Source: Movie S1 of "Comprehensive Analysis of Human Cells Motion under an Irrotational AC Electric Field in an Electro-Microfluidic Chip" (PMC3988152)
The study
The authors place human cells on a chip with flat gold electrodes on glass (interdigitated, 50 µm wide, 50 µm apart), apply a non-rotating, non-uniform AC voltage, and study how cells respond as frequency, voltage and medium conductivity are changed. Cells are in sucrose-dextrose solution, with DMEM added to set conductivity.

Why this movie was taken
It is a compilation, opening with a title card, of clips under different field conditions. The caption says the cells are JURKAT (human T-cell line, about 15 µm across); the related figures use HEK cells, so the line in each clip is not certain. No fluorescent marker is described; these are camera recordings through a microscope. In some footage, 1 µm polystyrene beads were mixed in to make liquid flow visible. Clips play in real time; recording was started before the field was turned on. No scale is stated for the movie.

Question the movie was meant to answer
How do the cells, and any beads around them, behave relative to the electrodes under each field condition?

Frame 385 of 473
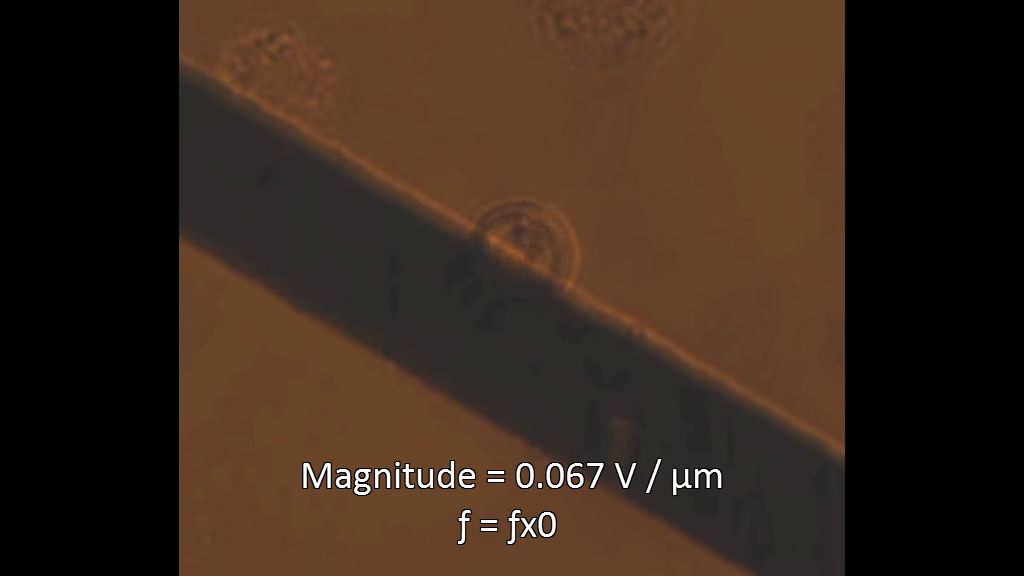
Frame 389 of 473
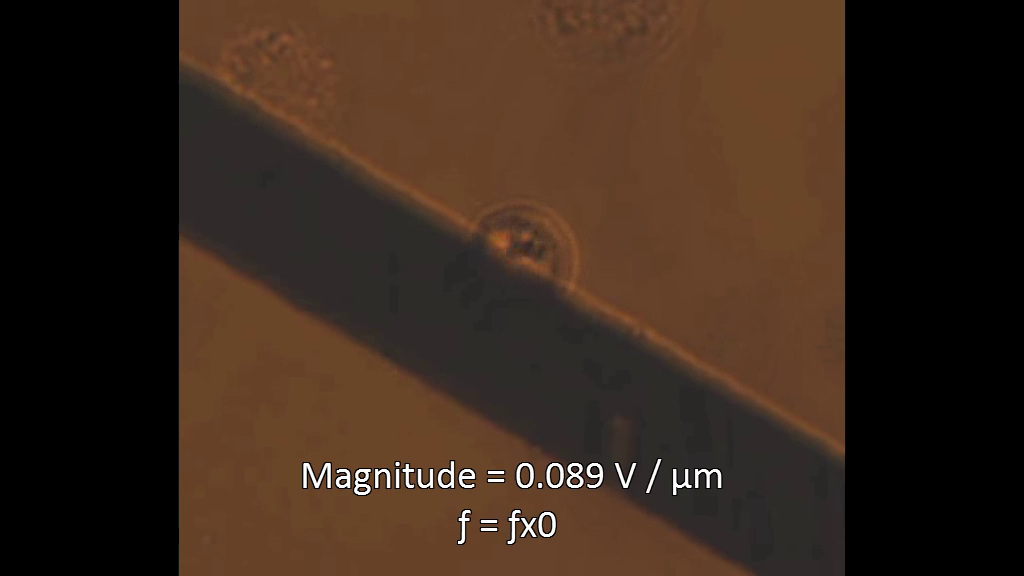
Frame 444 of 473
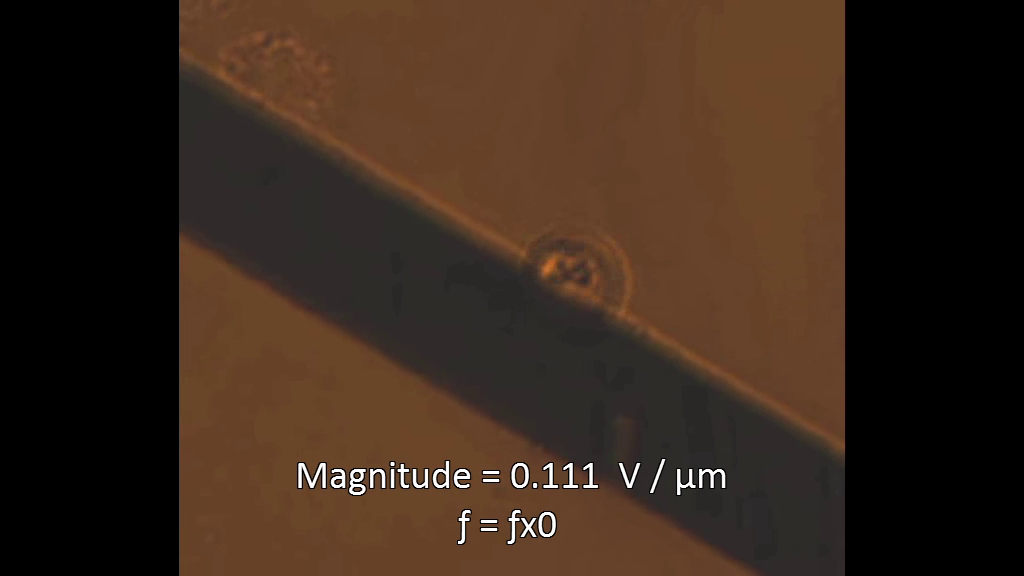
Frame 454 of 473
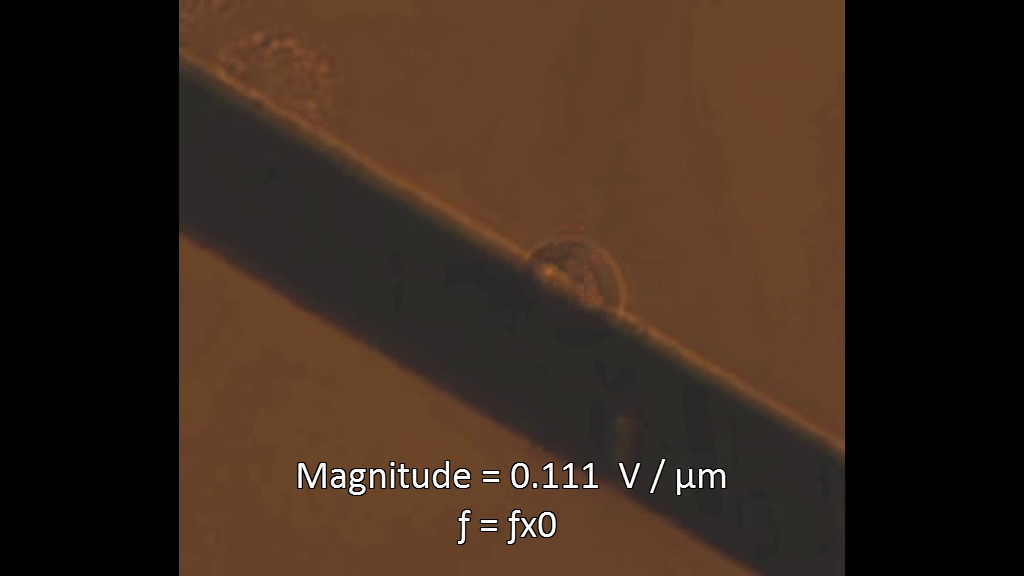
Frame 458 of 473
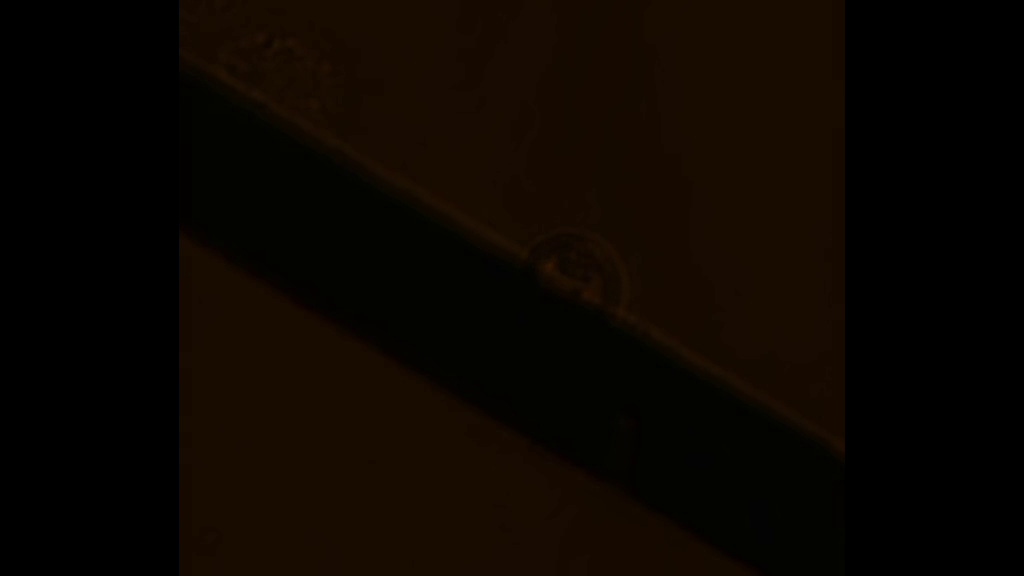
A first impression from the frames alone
Cell spin rises roughly with the square of the field, not the fourth power expected of the electrothermal flow drawn on the card. Seen: the same dark core and bright granules return about every 13-14, 6.5 and 5 frames at 0.067, 0.089 and 0.111 V/µm, so spin rises about 2.1-fold and 2.8-fold. Established: a torque proportional to field squared predicts 1.8 and 2.7; Joule-heated electrothermal flow predicts about 3.1 and 7.5. Inference: electrical torque on a polarized cell, or an electro-osmotic roll with the same law, drives the turning better than the mechanism in the card's sketch. Caveats: one cell, few turns at the fastest step, a moving cell, and possible aliasing if the true spin exceeds the video rate.

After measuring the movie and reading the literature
Cell spin tracks field squared, not fourth power
As the voltage was raised in two steps, the one cell that could be timed spun about 2.1 and then 2.8 times faster, close to the square of the field and well below the fourth power expected if heat-driven liquid flow alone were turning it.

One intact cell rolls on the edge of the energised electrode, and it is the only cell in this file whose spin I could time at several fields. What is missing comes first. No bead or multi-cell voltage series exists here, so the cause is untested. My test of whether the views keep the same order at higher field, meant to exclude hidden reversed spin, was inconclusive: 2 of 5 events at the middle field, 5 of 6 or 3 of 6 at the highest, all within chance spread.

The recurrence itself is firm. A frame-pair similarity matrix gives about 13.1, 6.3 and 4.9 frames per turn, and timing the high-contrast view gives 13.4, 6.5 and 4.8. A damaged cell and bare electrode in the same frames show none. Spin rises about 2.1-fold, then 2.7-2.9-fold, and the overall exponent is 1.98-2.13 by three readings. It is not a clean square: the first step is steeper (about 2.5) and the second shallower (1.2-1.6).

A plain fourth-power law needs 4.3 and 1.8 frames. The first would be visible, and the second would alias to about 2.3 frames, not 4.8. Reversed aliases demand implausible jumps in exponent, so aliasing is unlikely though not excluded by the direction test.

A field-squared drive is thus the better reading. My estimate gives electrothermal flow at or below 2 µm/s, too slow for the spin, and electro-osmosis by Eq. 5 fast enough. But the paper's Fig. 2b1 draws electro-osmosis as negligible at tens of kHz, against my estimate, while Fig. 3b draws the combined flow largest near crossover. Direct electrical torque remains open and would obey the same law.

Little is new. Fig. 6a2 already plots HEK spin against field, with a slope near 1.7 by my reading. The text cites a quadratic law from Ouyang et al. and Eq. 9 allows one. Chau et al. (PMC3540069) printed a quadratic relation in 2013. What is left is a criticism: the paper does not note that its voltage data sit poorly with electrothermal flow alone. Yeast in an electro-osmotic vortex show an exponent near 3.4 by my arithmetic, so an exponent cannot by itself name the drive.

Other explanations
1. Electrothermal flow alone, fourth power (the card's sketch). Predicts 4.3 and 1.8 frames per turn from 13.4; seen 6.5 and 4.8. The 4.3-frame period is above the 2-frame limit, and a 1.8-frame period would alias to about 2.3, not 4.8 (arithmetic). About 0.05.
2. Electrothermal law masked by position, wall drag or saturation. For: local exponent falls from 2.6 to 1.4 and the cell drifts along the edge. Against: the estimated flow is too weak. About 0.12.
3. Aliasing. The direction test could not exclude it. Against: if only the last step were aliased and reversed (0.79 turn/frame), the second-step exponent would be about 7.4; if both were (0.85, 0.79), spin would rise 11-fold then fall. No simple law fits. About 0.04.
4. Linear law above a threshold near 0.04 V/µm. Not excluded by three points here; Fig. 6a2 plots mean spin at 0.019 and 0.032 V/µm for other cells, though the lowest error bar reaches zero. About 0.04.
5. Compression or display artefact. Controls show no recurrence. Below 0.01.

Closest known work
Nearest: PMC3540069 (Chau 2013; opened, passages). Melan-a cells and lymphocytes self-rotate in an irrotational AC field at 40 kHz, 0-20 Vpp; the plots "indicate a quadratic relationship". Differs: optical electrodes, mouse cells, mass-asymmetry dipole proposed; no fourth-power comparison in the passages read.
PMC3988152 (source, opened): Fig. 6a2 and the cited Ouyang law.
PMC10968096 (opened, passages): electro-osmotic vortices rotate yeast, K562 cells and beads at 500 Hz-range fields; yeast 9.1 rpm at 7 Vpp to 56.8 at 12 Vpp, exponent about 3.4 by my arithmetic, so an exponent is not a pure fingerprint.
PMC6190232 (opened): spin measurement method; no voltage law in the passages returned.
PMC7281274 (opened): review; references only.
Ouyang 2013 and Liang 2015 not found in the open corpus.
Left as new: only the point that this paper's own voltage data sit poorly with its named mechanism.

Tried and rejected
Direction test against aliasing: inconclusive in two forms, so the claim of a preserved order is withdrawn. Ring-fit tracking was unstable (radius 60 to 23 px) and was replaced by interpolated hand-set positions with shift-tolerant matching. Second rotation clip (frames 265-299): best correlation 0.42 at lag 6, no reliable period. Absolute rpm not claimed, since the frame rate is unknown. Caption times rejected as the best change points, but the exponent is similar with them (2.13).

